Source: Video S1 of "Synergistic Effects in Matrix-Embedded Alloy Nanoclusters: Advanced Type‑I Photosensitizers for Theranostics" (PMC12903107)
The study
The authors make gold nanoclusters carried on cellulose nanocrystals, some doped with silver, palladium or platinum, and test them with light on cultured cancer cells and on human neuroblastoma SH-SY5Y spheroids grafted onto chicken embryos cultured outside the shell (ex ovo).

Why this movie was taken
It is a general view of an ex ovo chicken embryo culture 4 days after membrane rings carrying SH-SY5Y spheroids were placed on the chorioallantoic membrane (CAM), on days 7-8 of development. The list mentions no nanoclusters for this movie; its companion, Video S2, has them added. The rings are cut from cell culture inserts with a PET membrane, trimmed to 2-3 mm high. The cells express eGFP and firefly luciferase. The methods cite an Olympus SZ61 fluorescence stereomicroscope used to detect GFP; the two frames seen are in ordinary colour, and whether other parts show fluorescence is unsure. The field changes between first and last frames. No labels, clock or scale bar are visible; playback speed is not stated.

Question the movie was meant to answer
What do the embryo, its membrane and the grafted ring look like at this stage, and is anything moving?

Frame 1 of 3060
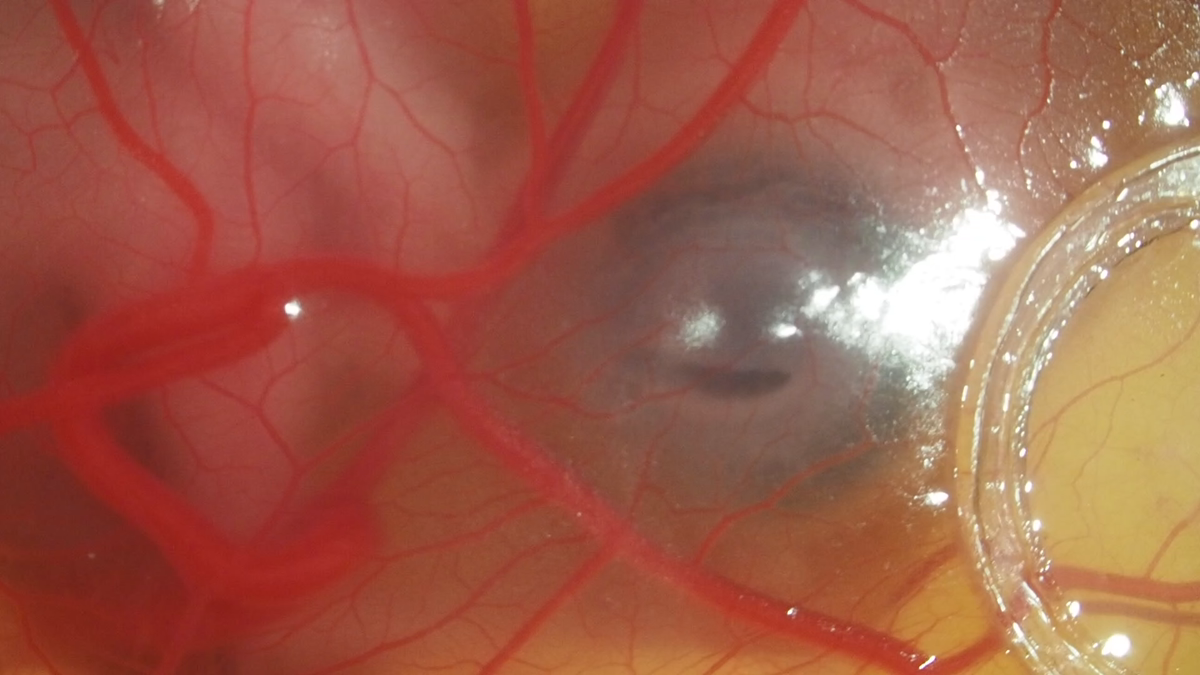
The chick embryo lies beneath its chorioallantoic membrane (CAM), the vascular sheet that serves as its lung. The heart drives oxygen-poor blood out through allantoic arteries to a capillary bed just under the surface, and a vein returns it oxygenated. Haemoglobin provides the contrast here: thick, looping trunks, probably allantoic vessels near their stalk, divide into progressively finer branches, as expected of a mature exchange network. They look well filled, with no obvious haemorrhage, so the circulation is probably intact, although one frame cannot show flow or heartbeat.

The embryo's eye is a large grey disc, darkened by pigment in its wall. A dimmer round area near its centre is probably the pupil, and the dark ellipse lies at that area's margin. The ellipse may be an unclouded edge of the pupil or the gap beside a developing lid; the movie cannot decide. If grafting was on days 7-8, the embryo is now about day 11-12.

The ring rests on the CAM beside the eye and marks the graft site for the SH-SY5Y spheroids. The embryo's immature immunity generally lets human cells survive there, and CAM vessels can supply them. Blood-filled vessels cross the ring's interior above yellow, probably yolk-filled, background, so the host tissue there still holds blood. No tumour mass is clear in the visible part, and eGFP is not evident in this ordinary-colour view. The movie can test whether embryo and graft site remain alive without nanoclusters.

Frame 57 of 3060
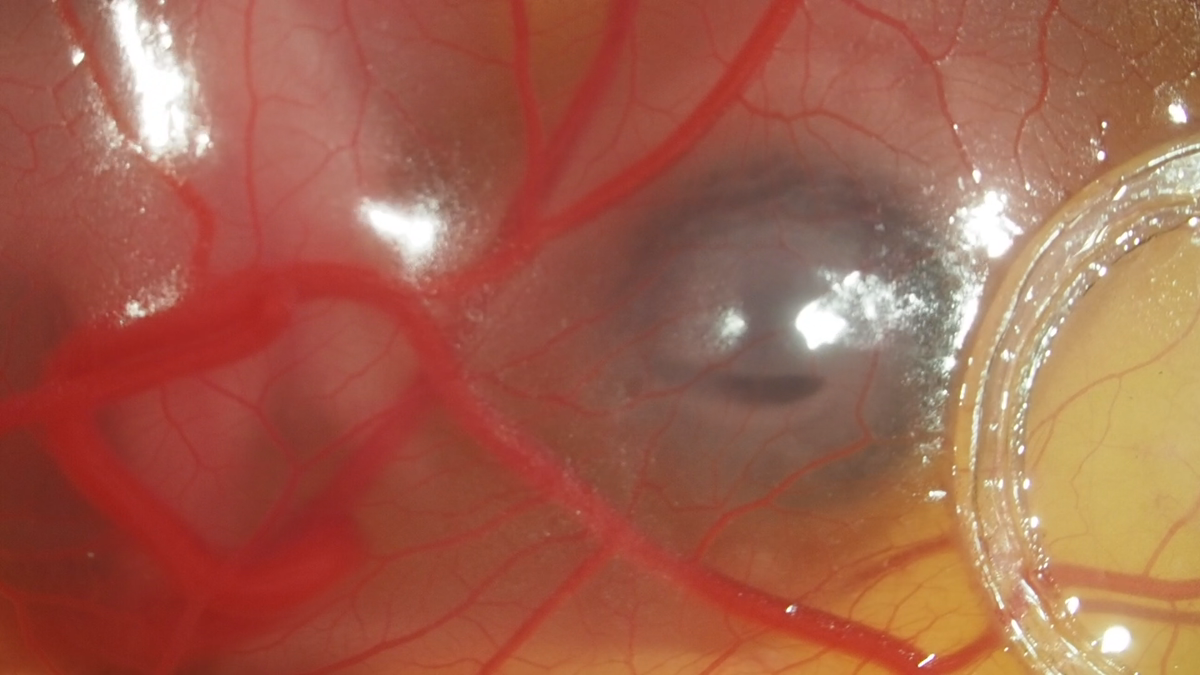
The embryo jerks twice beneath its CAM. The eye shifts toward the ring near frame 37, eases partly back by frame 49, then jumps farther by frame 55, reaching about a tenth of its own width. Its dark ellipse makes these moves, supporting the reading that it belongs to the eye rather than the overlying membrane. The ring and nearby CAM vessels stay almost still, so this is not a shift of the whole dish or camera. The large vessel loop on the far side of the eye is displaced the other way at the second jerk, and the changed glare suggests the wet membrane is being tilted or pushed up from below.

The cause is probably spontaneous motor activity: the embryonic chick spinal cord generates network activity that drives movements (PMC7340840). A fast jerk, partial relaxation and a second jerk fit such bursts. Contraction of amniotic smooth muscle can also rock an embryo and is not excluded. Either would indicate living, contractile tissue. The vessels remain filled, with no visible bleeding, but blood flow itself is not resolved.

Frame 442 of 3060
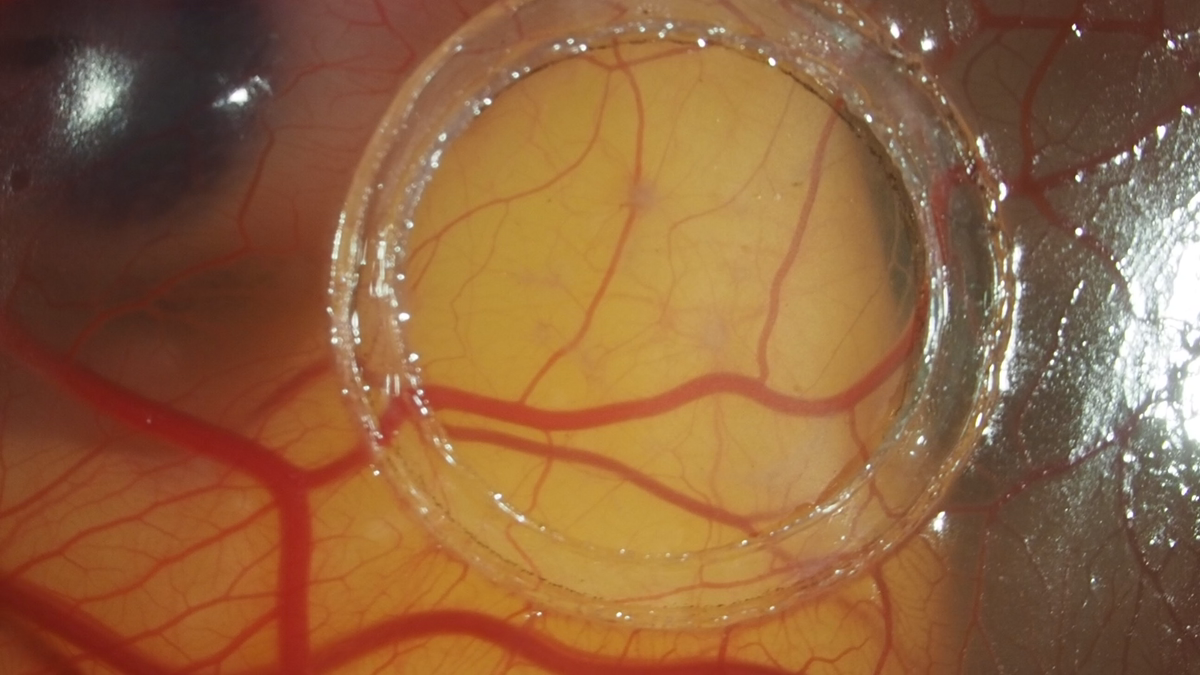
The embryo keeps moving under a nearly still ring until the view begins to slide near frame 190. By about frame 91 the eye falls back almost to its earlier distance from the ring while also shifting sideways. It then heads toward the ring again, with a quick step near frame 139, and stays displaced by more than a tenth of its width. The vessel loop twitches briefly near frames 139 and 169. This uneven series of fast steps and slower relaxations fits motor bursts better than a regular amniotic rhythm, although the body itself is hidden.

The view then slides across to the whole ring, where the CAM carries its circulation straight through the graft site. A thick trunk passes under the wall, crosses the interior and continues out the far side, with a thinner companion vessel and fine branches. The vessels stay filled where they pass beneath the plastic, so the ring's weight has not visibly blocked them.

Inside the ring, several small, hazy, pale pink-violet patches sit on or between vessels, and fine vessels appear to converge on some. They move with the CAM, so they belong to the tissue. These are candidate SH-SY5Y deposits; tumour cells commonly secrete VEGF and draw vessels in. A local CAM thickening or tiny bleed could look similar, and only eGFP would identify them.

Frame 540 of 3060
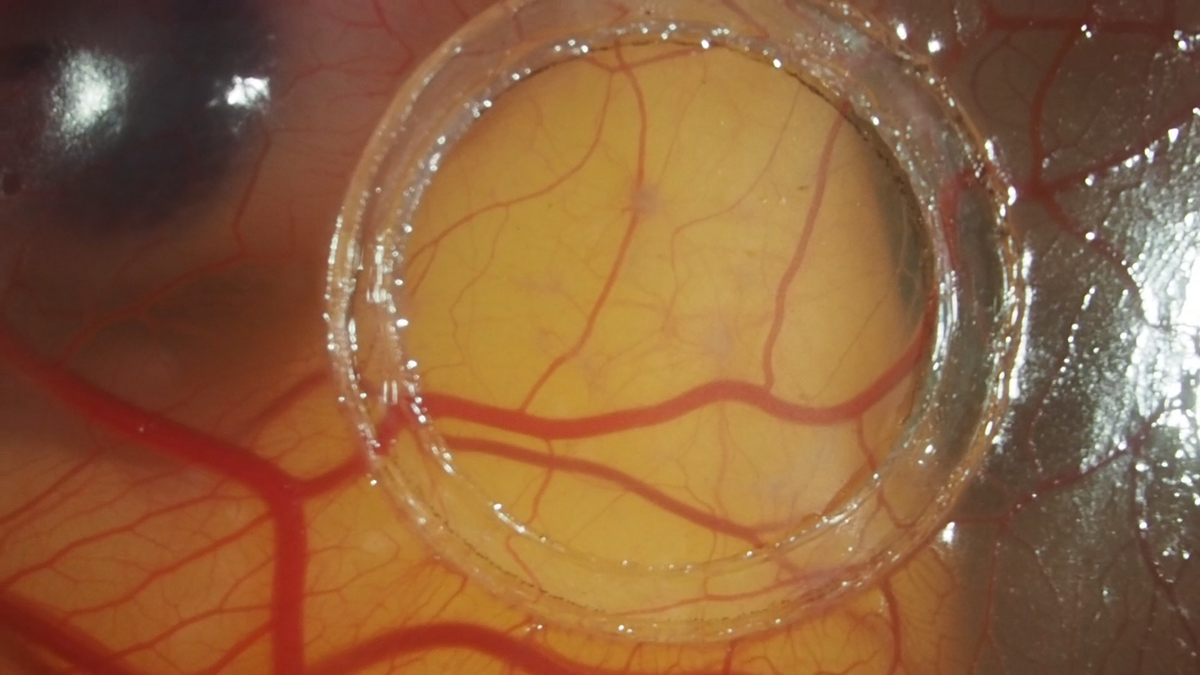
The embryo moves once more while the graft site stays stable. Between about frames 463 and 469 the eye's margin draws back by a few per cent of the eye's width, holds there for several samples, and returns gradually by about frame 529, while the ring and the vessels inside it barely move. This is another small shift of the embryo under a still membrane, again probably motor activity or an amniotic contraction.

Only at the end do ring, trunk vessels and CAM branches spread slightly apart together, including the rigid plastic ring. Vessels cannot grow or dilate like that in step with plastic, so the whole preparation probably came nearer the lens, or the focus or zoom was adjusted.

The trunk crossing the graft appears to curve along the far wall and continue toward branches over the darker region outside, perhaps tissue beyond the yolk. That continuity supports a CAM circulation shared between graft site and surroundings. The trunk keeps its calibre and shows no visible leakage. The hazy patches hold their places relative to their vessels, consistent with anchored tissue, but they neither enlarge nor reveal whether they are SH-SY5Y cells.

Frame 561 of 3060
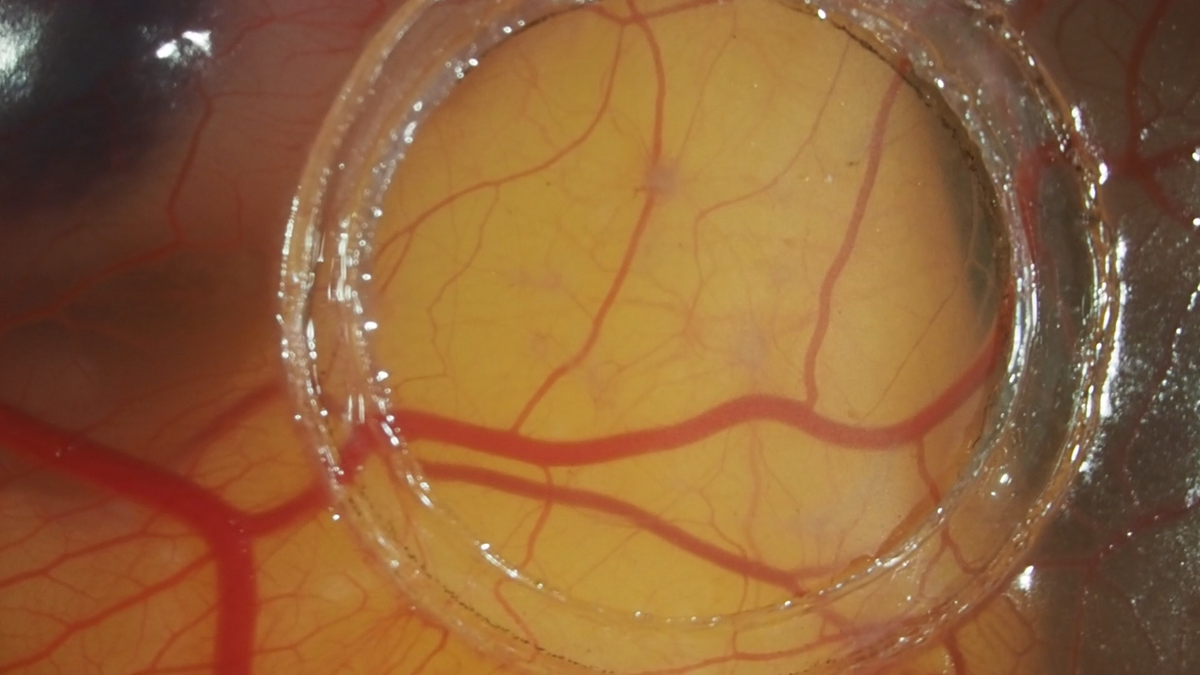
The embryo and graft site show no biological change over this interval. Eye, ring, vessels and hazy patches all spread from a common centre in proportion, by roughly a fifth, so magnification increased; this strengthens the previous note's imaging explanation and weakens the idea of the embryo lifting its membrane. The eye moves only as far as that enlargement predicts, so the embryo was probably resting between movements.

The closer view shows more clearly how the CAM tissue is organised. One patch sits directly on a branch vessel, and fine capillary-sized or slightly larger vessels radiate from it and from a larger patch nearby. Such spoke-like convergence is known around angiogenic grafts on the CAM, where VEGF and related signals steer host sprouts, so these are probably spheroid sites. Local injury or inflammation from the grafting could draw vessels in similarly. The trunk remains well filled across the ring, although blood flow is still unresolved.

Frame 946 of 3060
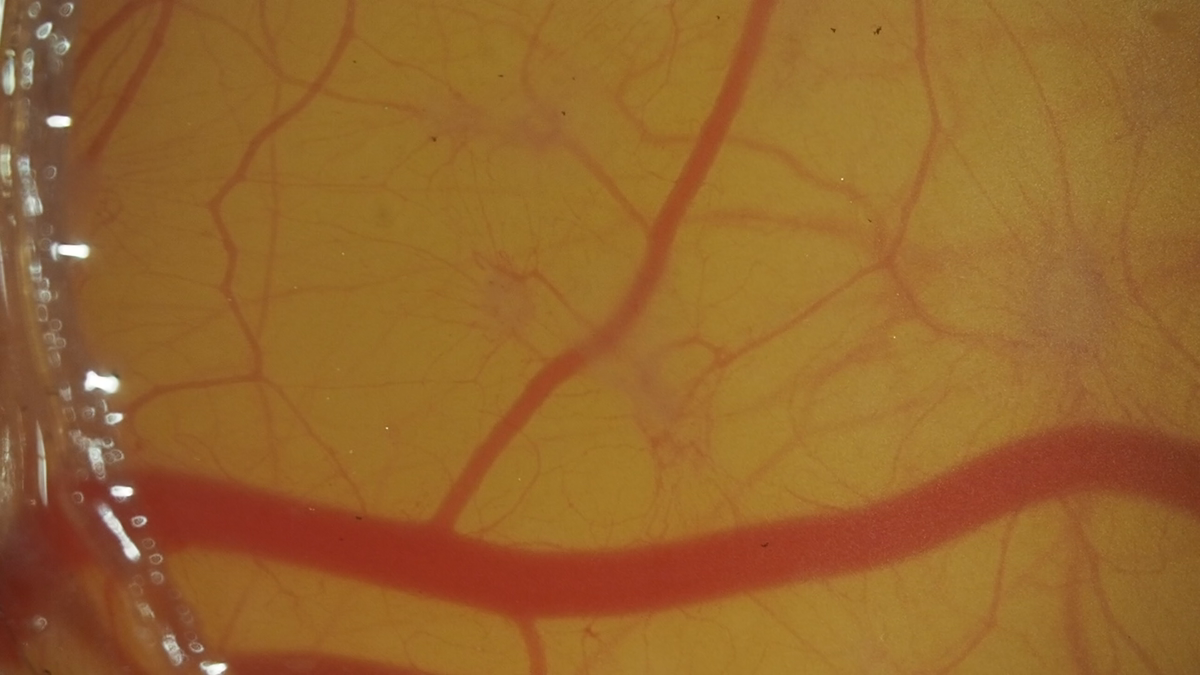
The graft bed shows no visible growth or remodelling. Trunk, branches and patches enlarge together about 2.7-fold and then hold almost still, so the trunk has not dilated and no embryo movement is tugging on the CAM.

At this magnification the host vessels look reorganised around separate foci. Small tufts of short, twisted vessels sit at two pale patches flanking the main side branch, while fine, straighter vessels fan out from the larger patch above the trunk. That local pattern fits sprouts following VEGF-like signals from small grafts, and makes simple bleeds less likely. Small injuries or inflammation could still produce it, and eGFP is needed to show SH-SY5Y cells.

Blurred vessels cross beneath sharper ones, so the bed has depth: probably deeper CAM or yolk-sac vessels under a superficial network. The trunk and its branches remain continuous and filled, without obvious leakage, but individual blood cells and their flow cannot be made out.

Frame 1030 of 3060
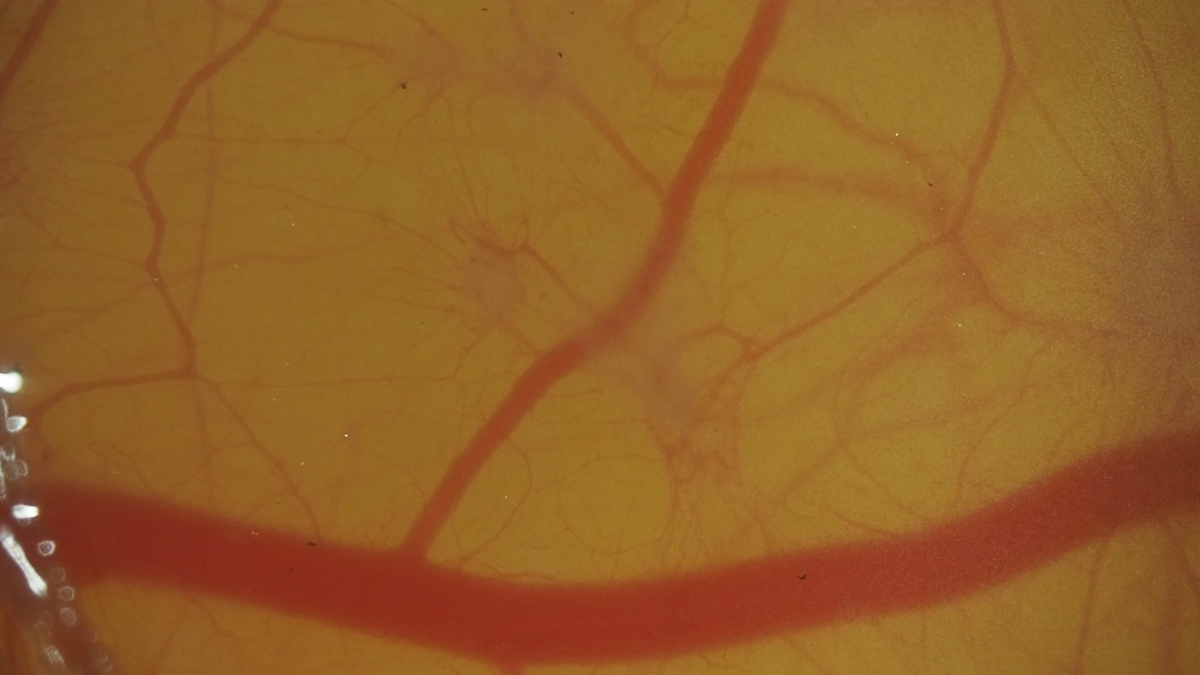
The graft bed is unchanged: its vessels and pale patches hold still, then spread apart together by about a fifth as magnification rises again. No vessel has dilated or sprouted, and no embryo movement is distorting the CAM.

The closer view adds how the foci connect to the host circulation. The tuft on one side of the main side branch joins it through a short, kinked vessel, while the tuft opposite lies beside the curled end of a branch arriving from a separate junction. Both foci are therefore probably perfused by existing CAM vessels, although without visible flow, feeding arterioles cannot be told from draining venules. Pale haze partly veils the side branch between them, suggesting some of this tissue lies above it, as expected of cells placed on the CAM surface. Scarred or thickened CAM epithelium could look the same.

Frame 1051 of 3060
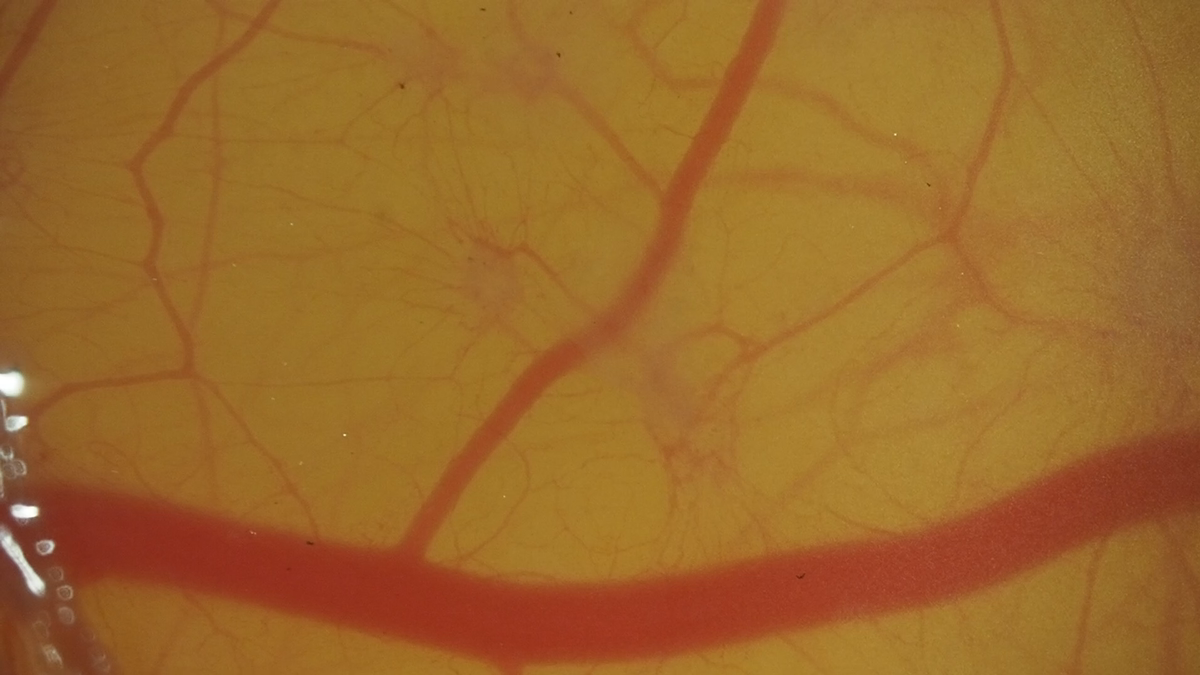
The tissue layers beneath the graft bed shift slightly while the superficial CAM stays nearly still. Beneath the kinked branch vessel near the ring's edge, a blurred vessel slides a little and crosses it at a slightly different place. On the other side of the graft, blurred vessels also shift slightly and a curved one becomes clearer, while the pale foci, tufts and trunk hold position and magnification is unchanged.

This favours a separate, deeper sheet, probably the yolk sac, over deeper vessels within the same CAM. Fluid and loose tissue would let it slip as the embryo or amnion moves, leaving the graft's own bed almost undisturbed. The shift is small, however, and a slight tilt or focus change could mimic it through parallax. If it is real, something below is still moving, but the cause is out of view.

The foci and their vessels show no growth or leakage, and blood flow remains unresolved.

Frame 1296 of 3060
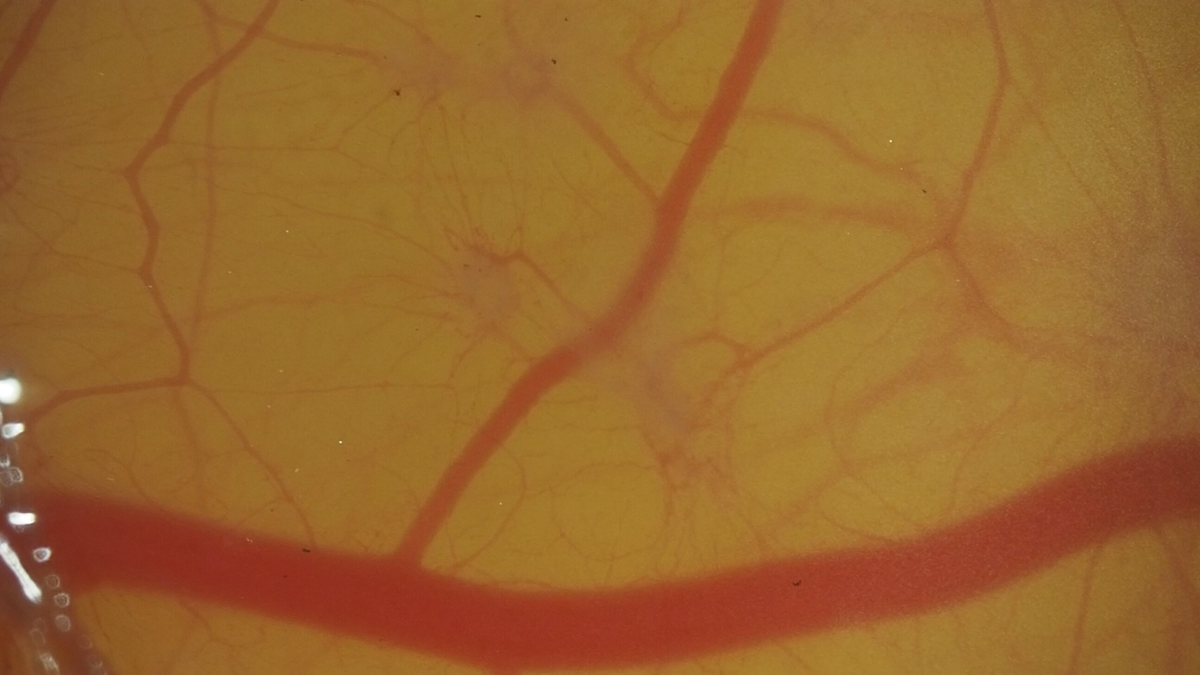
The layer beneath the graft bed swings sideways and mostly returns, showing that something under the CAM is actively moving. Its blurred vessels first slip toward the ring edge with the kinked branch, passing to the other side of that branch's junction. They then drift back more gradually, ending near but not exactly at their original crossings. Deep vessels on the far side of the graft move the same way, so a whole sheet slides while the trunk, tufts and pale foci barely move.

This strengthens the previous note's idea of a separate deeper sheet, probably yolk sac. Tilt is less likely because the superficial CAM and the ring's reflections are back in place while the deep vessels remain displaced. A brief blur of the CAM just before the swing could be refocusing or the membrane bobbing. An embryonic movement or amniotic contraction probably drives the slide, but its source is out of view.

The foci show no growth or leakage, suggesting the graft is mechanically sheltered; blood flow remains unresolved.

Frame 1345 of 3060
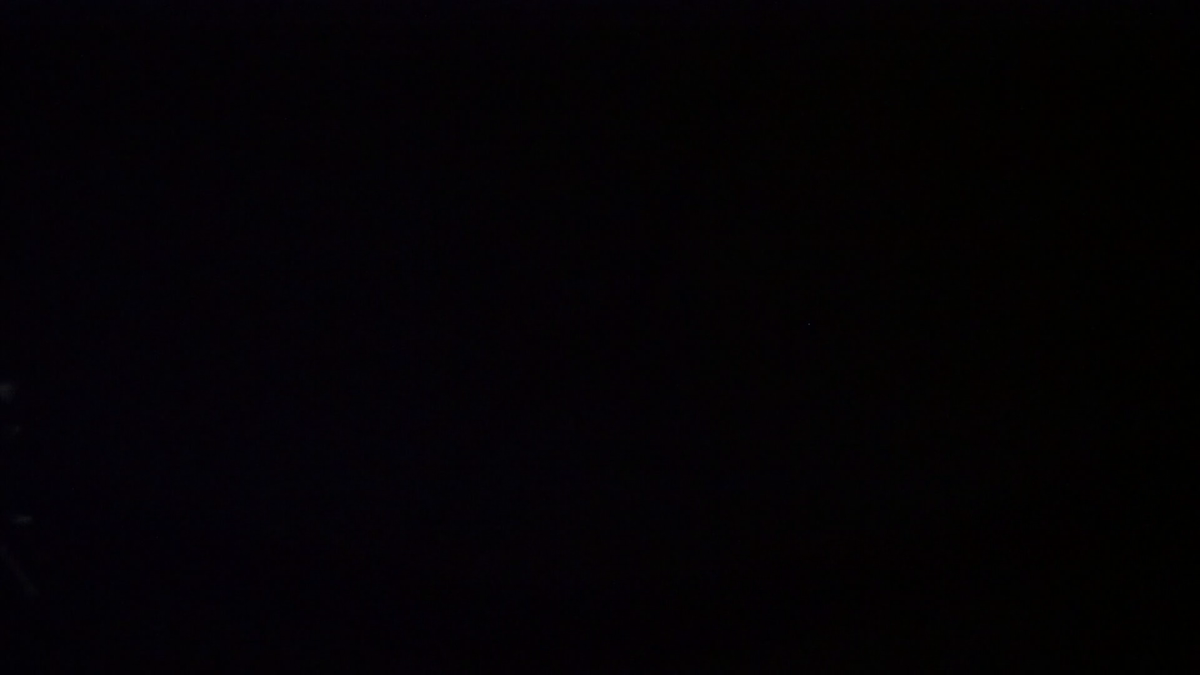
The graft bed shows no biological change before the illumination is turned down to almost nothing. Trunk, branches and pale foci darken together while keeping their shapes and positions, and the ring's reflections fade too, so this is not loss of blood or a change in perfusion. While they can still be followed, the deeper vessels make no further clear swing like the last one, suggesting that whatever moved them was resting or moving too little to detect.

The dimming may prepare for eGFP viewing, the test needed to decide whether the foci contain SH-SY5Y cells. In the nearly black frame, only faint ring reflections and a dim shadow where the trunk lies rise above noise, with no distinct signal at the foci. That does not count against living tumour cells there: eGFP emits only when excited, and neither excitation light nor a suitable camera exposure is evident yet.

